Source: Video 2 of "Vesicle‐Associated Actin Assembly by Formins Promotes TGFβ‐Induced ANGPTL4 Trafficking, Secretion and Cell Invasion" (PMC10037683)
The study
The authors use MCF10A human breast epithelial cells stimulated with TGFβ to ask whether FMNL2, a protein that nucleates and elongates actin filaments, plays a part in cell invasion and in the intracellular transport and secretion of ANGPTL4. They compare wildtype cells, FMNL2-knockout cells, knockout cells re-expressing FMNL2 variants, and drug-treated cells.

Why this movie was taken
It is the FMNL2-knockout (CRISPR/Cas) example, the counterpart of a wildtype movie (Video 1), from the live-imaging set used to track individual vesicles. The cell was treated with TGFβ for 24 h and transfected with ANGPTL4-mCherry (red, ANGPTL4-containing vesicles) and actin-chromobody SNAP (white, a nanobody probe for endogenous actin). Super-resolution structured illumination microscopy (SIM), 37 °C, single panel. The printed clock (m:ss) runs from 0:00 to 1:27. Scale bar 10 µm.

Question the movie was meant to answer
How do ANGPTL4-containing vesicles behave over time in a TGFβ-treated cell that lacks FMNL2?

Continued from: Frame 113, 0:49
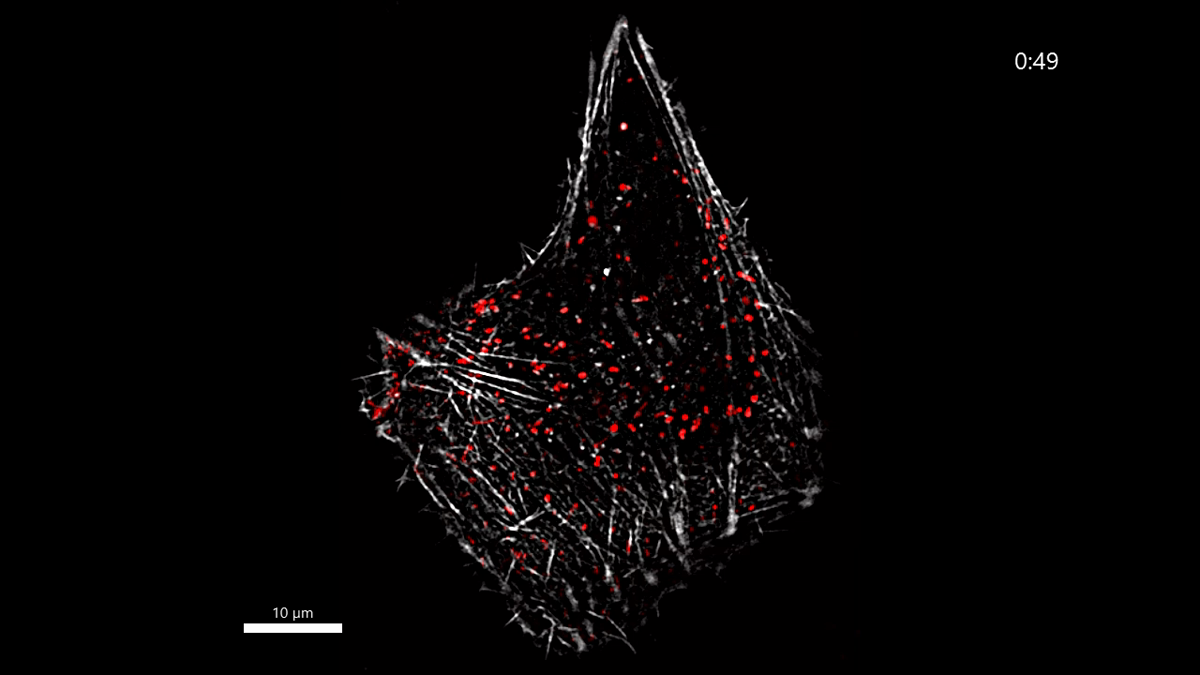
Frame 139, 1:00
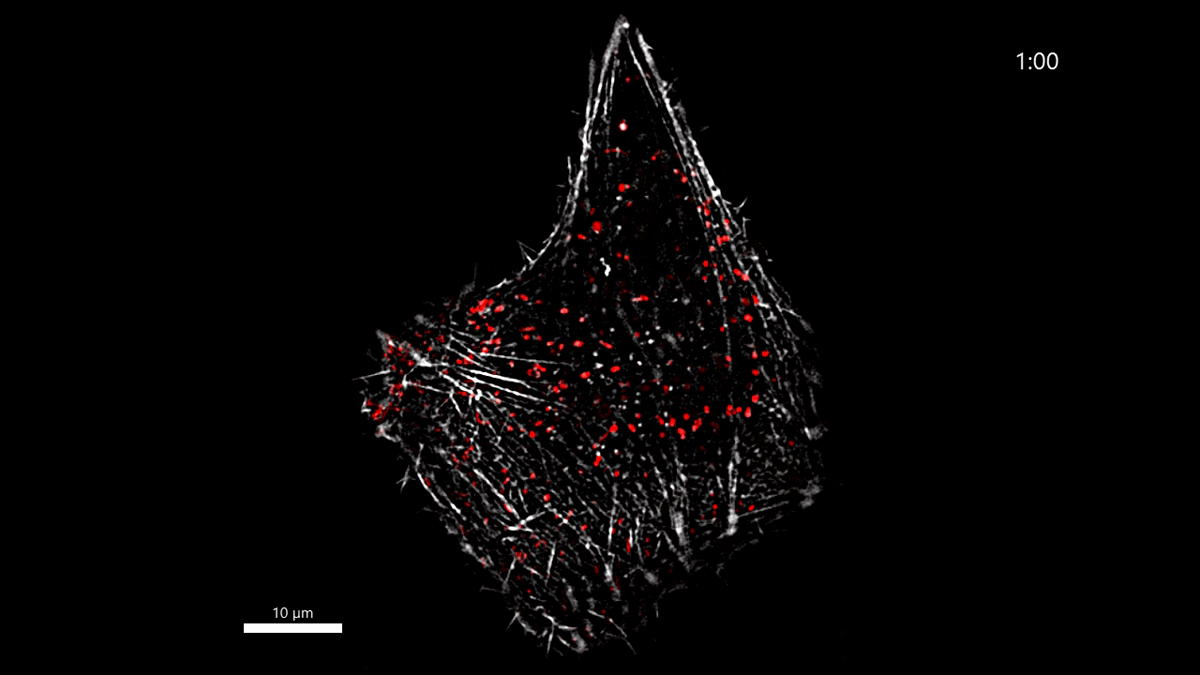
A new ANGPTL4 carrier runs in the narrow process. It appears at about 0:52 near the bundle on the concave side, moves about 1.5 µm toward the process tip at roughly 0.7 µm/s as a tubule 1.5-2 µm long, and pauses beside a small stationary vesicle. From 0:57 signal streams past that vesicle and out across the process, forming a streak about 2-3 µm long by 1:00, so the same carrier probably turned onto another track.

The streak below the fan bends at 0:49-0:52: its front end turns along an actin bundle while its rear draws in, with little change in total length, and the hook then stays in place to 1:00. A single flexible tubule sliding around a corner explains this better than a row of separate vesicles. Near the fan's inner end, one vesicle stretches away from a neighbour and ends about 1.6 µm nearer the cell centre. The large vesicle in the narrow process shifts about 0.7 µm.

The brightest central actin punctum extends from a compact body into a bent structure about 2 µm long, at about 0.1 µm/s on average. This fits Arp2/3-driven assembly such as an endosomal comet tail; sliding or unfolding of existing filaments could look similar. It carries no visible ANGPTL4, so nothing links it to secretory transport. Most other vesicles stay confined.

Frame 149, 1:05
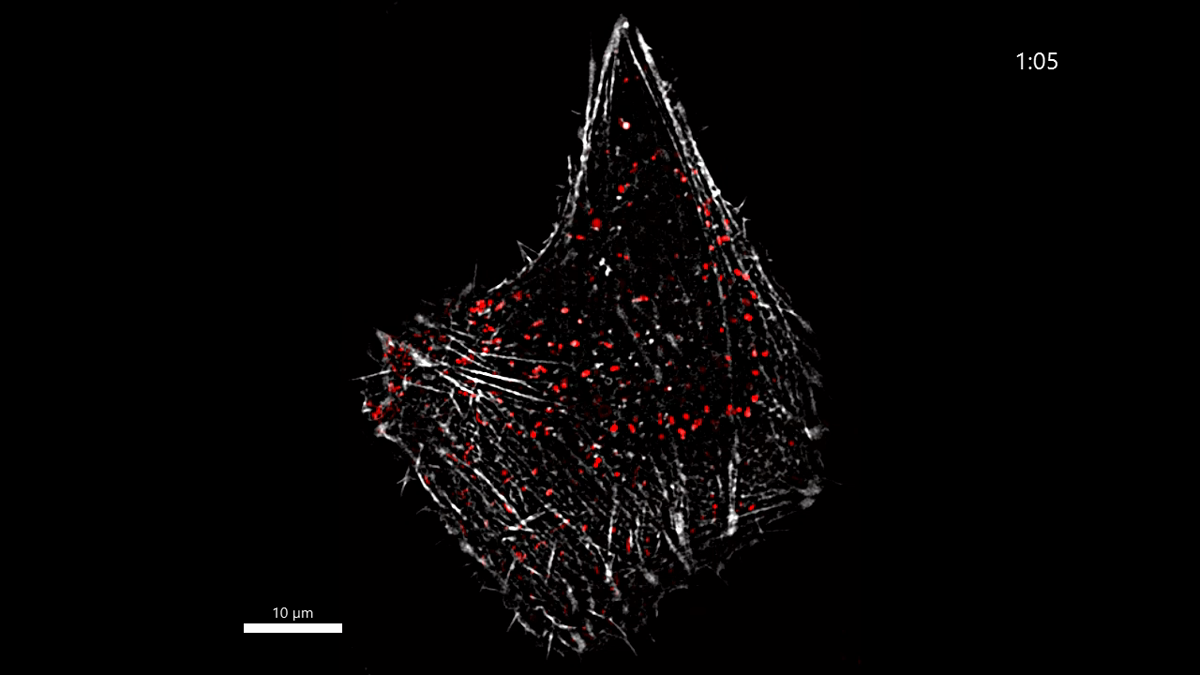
One ANGPTL4 carrier completes a fast run across the narrow process while most vesicles stay confined. The streak detaches from the small vesicle it had passed, which stays behind, curves across the process and comes to rest near its middle by about 1:03. It covers about 2.5 µm in 3.5 s, roughly 0.7 µm/s, as much across the process as away from its tip, then shortens from about 2.5 to 1.7 µm. Its bending, lengthened shape fits a tubule pulled by a microtubule motor along a curved track. Having first moved tipward, this carrier now turns away, so fast transport without FMNL2 is not always directed outward.

The bent actin structure stops lengthening and separates at its thin middle into two adjoining clumps by 1:03-1:05. Its total signal does not fall, so this is division or severing of the assembly rather than net disassembly, and it still carries no clear ANGPTL4.

Vesicles at the lower edge of the central region keep their arrangement and the stress fibres persist, so cell contraction did not carry the runner. No fusion is identifiable.

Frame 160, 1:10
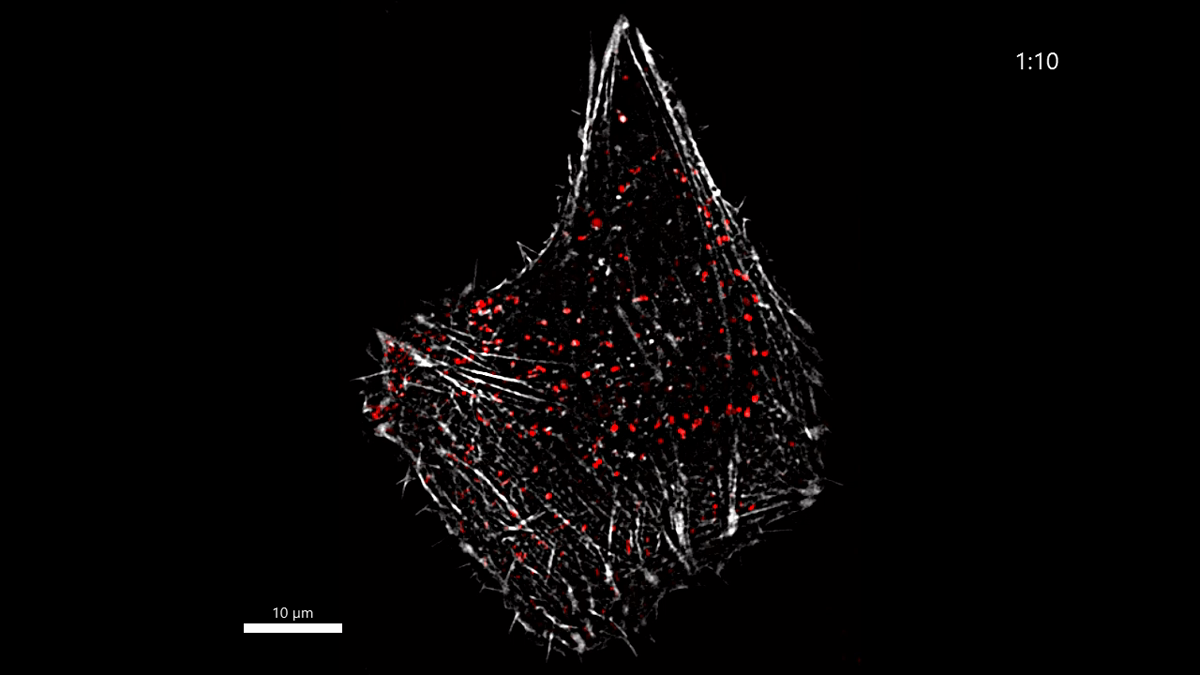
Most ANGPTL4 vesicles stay confined, and the carrier that ran across the narrow process has stopped. It stays within about 0.5 µm near the middle of the process, turning from upright to crosswise and becoming two-lobed. A stalled carrier held at one or two points and pulled by competing motors would look like this, though two adjoining vesicles could too.

The bright vesicle near the process tip moves about 0.7 µm tipward, mostly around 1:06-1:07. Actin-probe signal travels with it, so it may carry an actin patch, although signal overlap between channels could look the same. The shift is too short to tell motor stepping from a loosened tether.

The two actin clumps left by the bent structure keep about the same total signal, so they are not yet disassembling. Meanwhile, actin puncta brighten below the central region beside an ANGPTL4 vesicle, and a small actin ring without clear ANGPTL4 persists in the cell centre, possibly coating an endosome. Local actin assembly thus continues without FMNL2, within stable stress fibres. No fusion is identifiable.

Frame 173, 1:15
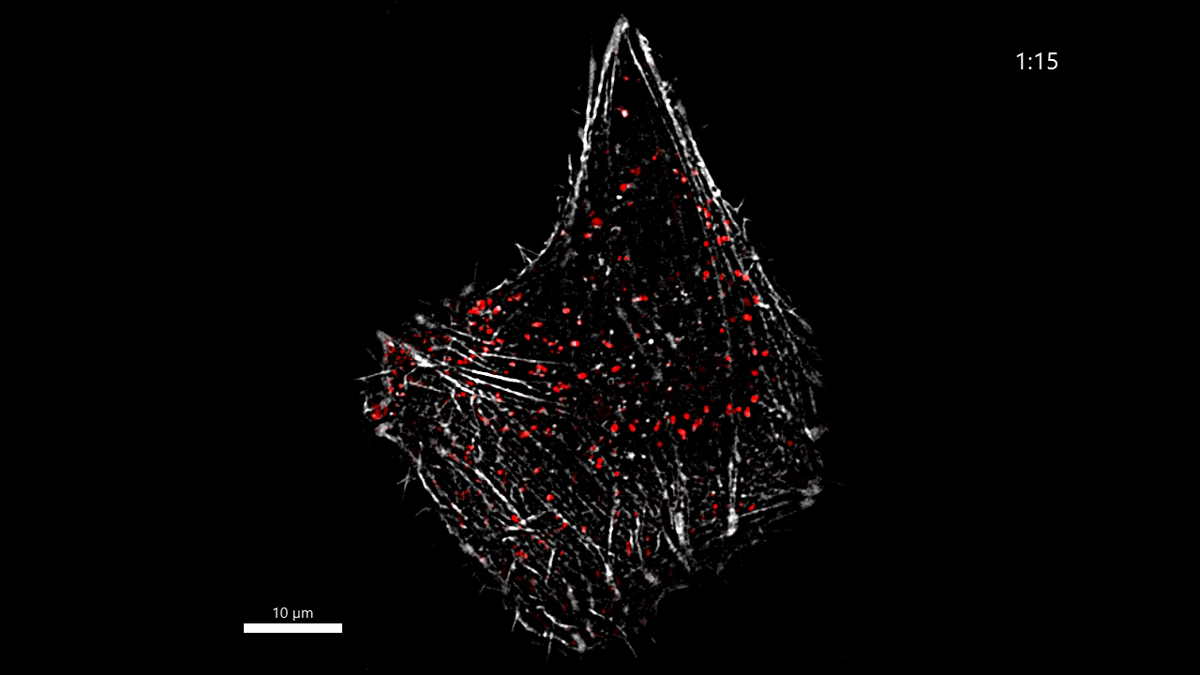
The ANGPTL4 vesicle near the process tip keeps creeping tipward, adding about 0.6 µm to its earlier 0.7 µm. A second step in the same direction makes recoil from one loosened tether less likely. At roughly 0.1 µm/s over both intervals, it moves much more slowly than the earlier runs, which fits slow or intermittent motor transport or an actin-based push. Actin-probe signal still travels with it, more than most ANGPTL4 vesicles carry, which makes general channel overlap a poor explanation but does not show that actin drives the movement.

Below the fan, neighbouring ANGPTL4 spots draw into a short row by about 1:13, then separate again by 1:15. Brief alignment on a shared track is plausible, but a tubule forming and breaking cannot be excluded.

The carrier that stopped in the middle of the narrow process stays within about half a micrometre, still changing shape. One round vesicle below the row at the lower edge of the central region edges about 0.4 µm toward the basal meshwork. The two actin clumps in the cell centre lose about a quarter of their signal, now fitting disassembly or loss of focus, while the fan and stress fibres persist. No long run or identifiable fusion occurs.

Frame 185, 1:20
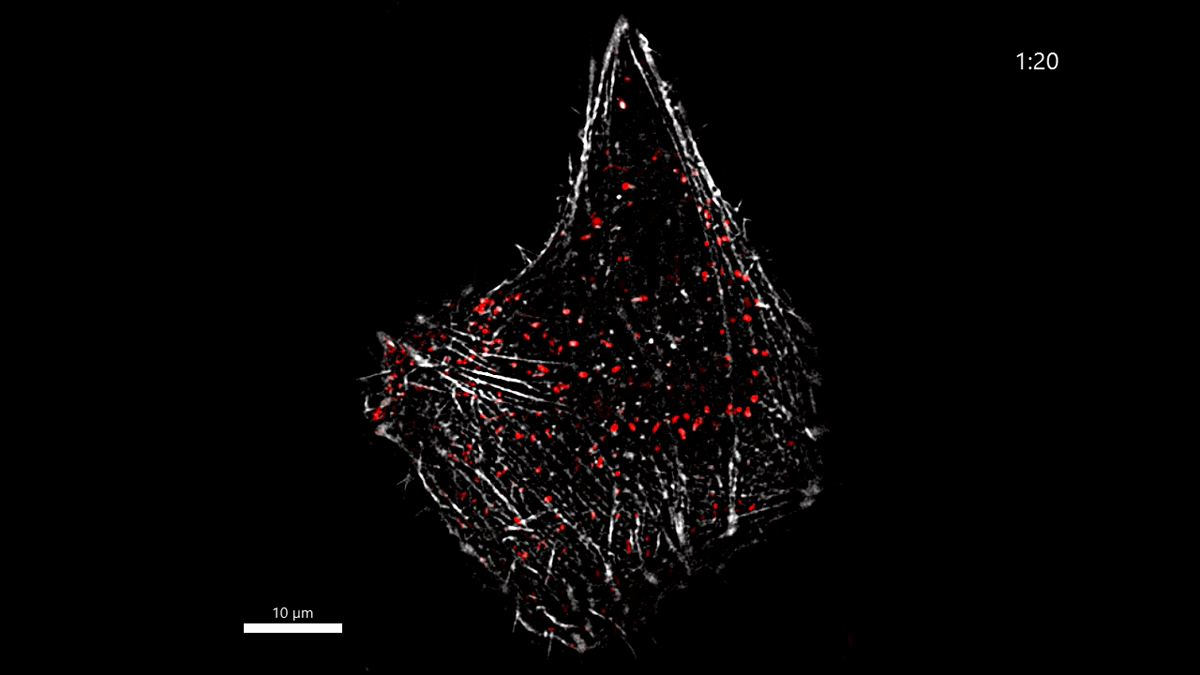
The ANGPTL4 carrier that had rested in the middle of the narrow process runs again, back the way it came. From about 1:17 it moves toward the bundle on the concave side, covering about 1.7-2 µm by 1:20 and drawing out into a streak about 3 µm long across the cell axis. At roughly 0.5-0.6 µm/s this fits a microtubule motor. One carrier thus pauses for about 13 s and reverses, as expected if opposing motors, or motors on differently oriented microtubules, take turns; microtubules are not labelled.

The vesicle near the process tip keeps moving tipward, adding about 0.8 µm, most of it after 1:17 at 0.2-0.3 µm/s. The creep therefore averages over slower and faster phases, which fits interrupted motor transport better than recoil of a loosened tether. Actin-probe signal still travels with it, leaving an actin-based push possible.

Most vesicles at the lower edge of the central region remain confined among persistent stress fibres and the fan, although the round one that was edging toward the basal meshwork goes another 0.4 µm. The two-part actin clump in the cell centre shrinks to small puncta, fitting disassembly or loss of focus. No fusion event is identifiable.

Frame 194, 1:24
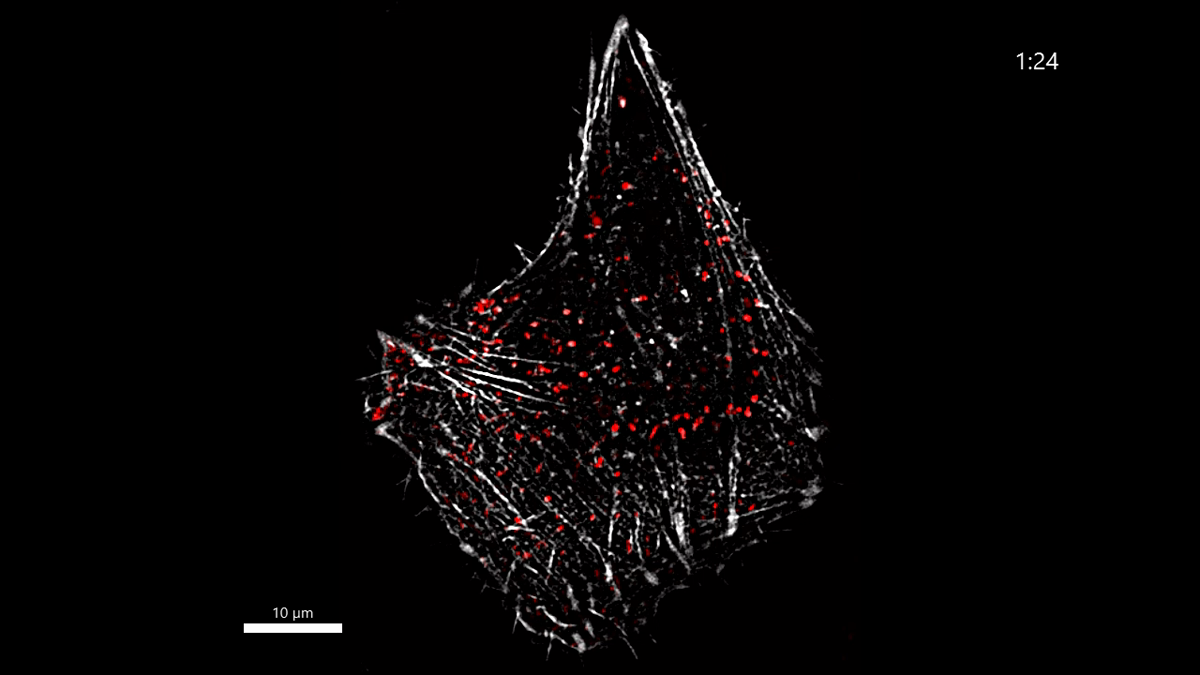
The reversing ANGPTL4 carrier reaches the concave-side part of the narrow process and settles, shortening from about 3 to 1.5 µm and dimming. It is now close to where its run across the process began, so its excursions gained it little net progress. The shortening fits recoil of a stalled tubule; the dimming could be loss of focus.

The vesicle near the process tip adds only about 0.2 µm. From about 1:21 the movie shows a new image only about every 1.7 s, each bringing little more change than one earlier step, so this apparent slowing is not evidence that the vesicle paused. Actin-probe signal remains with it.

At the lower edge of the central region, one vesicle elongates to about 2 µm toward the basal meshwork while its neighbours hold their places, suggesting a local pull on a still-anchored carrier. The round vesicle just beyond it loses most of its signal after 1:21. Secretion would remove cargo in this way, but no burst of signal spreads from the spot, and moving out of focus is as likely.

The old actin clump stays small, while a different clump, about 8 µm away toward the lateral bundles, grows and brightens. Actin assembly in the cell centre therefore shifts from site to site without FMNL2. The fan and stress fibres persist.

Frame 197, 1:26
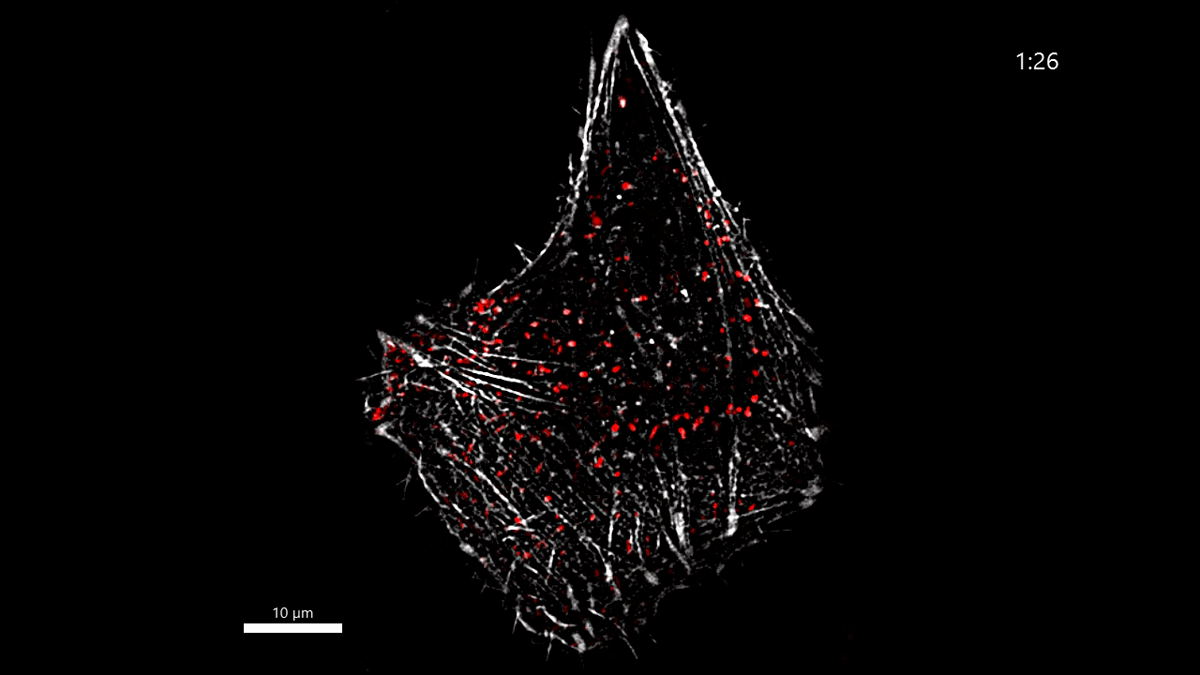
Nothing in the cell visibly changes over these 2 s. The ANGPTL4 vesicles keep their positions, outlines and brightness, and so do the smallest central actin puncta and the fine basal meshwork, which flickered in earlier intervals. A living cell at 37 °C would not stop so completely, so this is one image held while the clock advances. It should not be read as vesicle arrest, and it adds no support for tethering or for a pause of the vesicle near the process tip.

The earlier intervals therefore carry the answer: without FMNL2, this cell still makes ANGPTL4 carriers and can move a few at speeds compatible with microtubule motors, sometimes reversing, but most barely move within a persistent actin scaffold. No secretion event was identified. Whether FMNL2 loss causes the low mobility needs matched tracking in wildtype and re-expressing cells.

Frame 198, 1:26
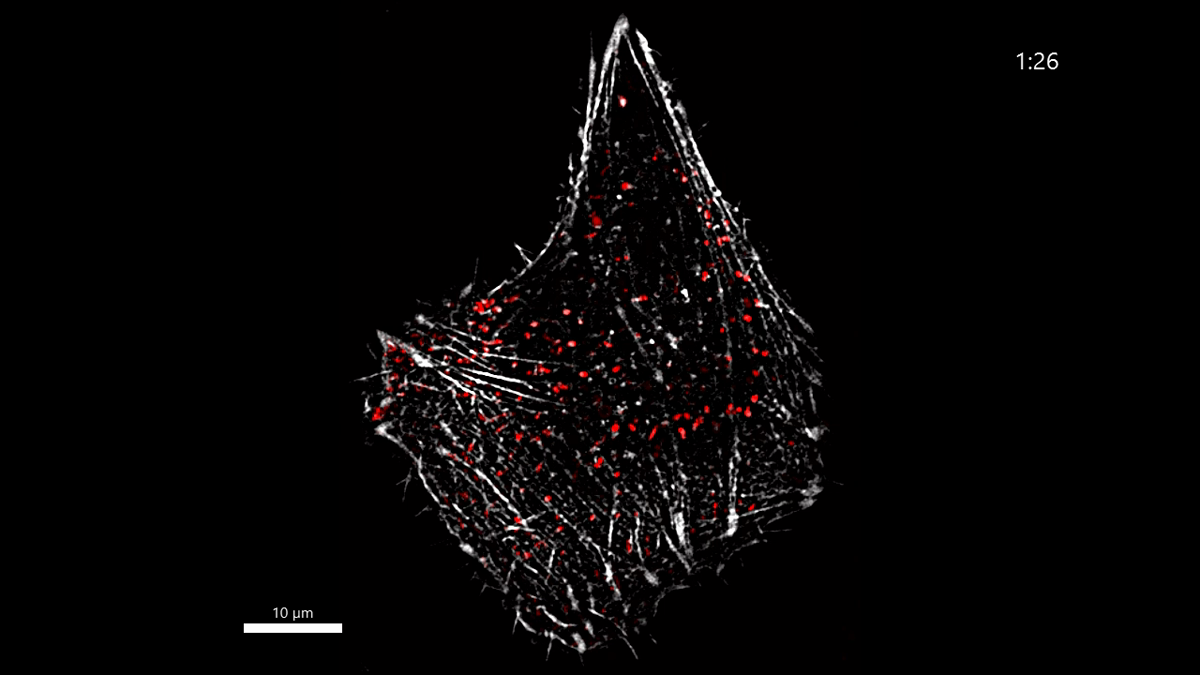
The cell moves on by one small step. At the lower edge of the central region the stretched ANGPTL4 vesicle leans slightly further toward the basal meshwork, the dim round vesicle beyond it fades further, and the vesicle near the process tip shifts by less than 0.1 µm in the same tipward direction. Most other vesicles stay where they were. The change is about what one or two successive images brought earlier, so the stillness just before came from a repeated image and the cell itself was still active.

This small step changes no conclusion: most ANGPTL4 carriers in this FMNL2-knockout cell move little, a few have made brief runs compatible with microtubule motors, and no secretion event could be identified.

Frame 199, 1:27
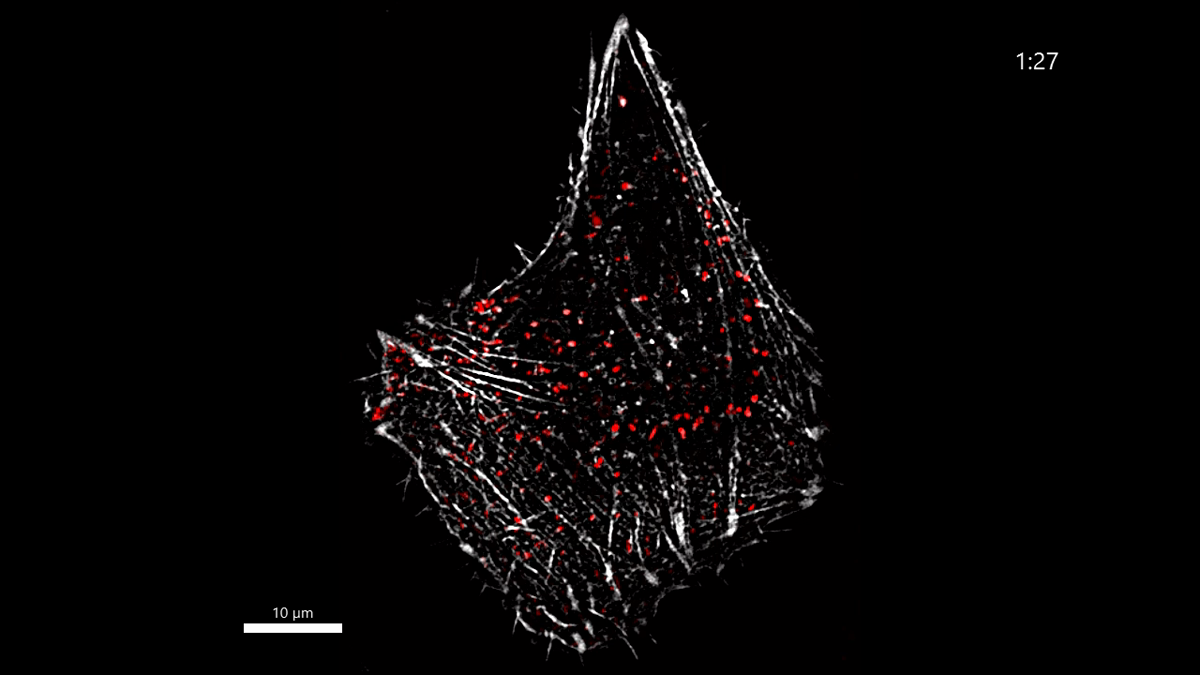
The cell shows no change: only the clock advances, to 1:27, while each ANGPTL4 vesicle beside the lateral bundles, including the dim ones, and the fine actin branches around them keep the same position, outline and brightness. Small actin assemblies and weakly labelled vesicles flickered within seconds earlier in the movie, so this is a repeat of the image just shown. It tells us nothing about vesicle tethering, actin turnover or whether the vesicle near the process tip would have moved on.

The reading of this FMNL2-knockout cell therefore stays the same: most ANGPTL4 carriers move little, with a few brief runs compatible with microtubule motors and no identifiable secretion.

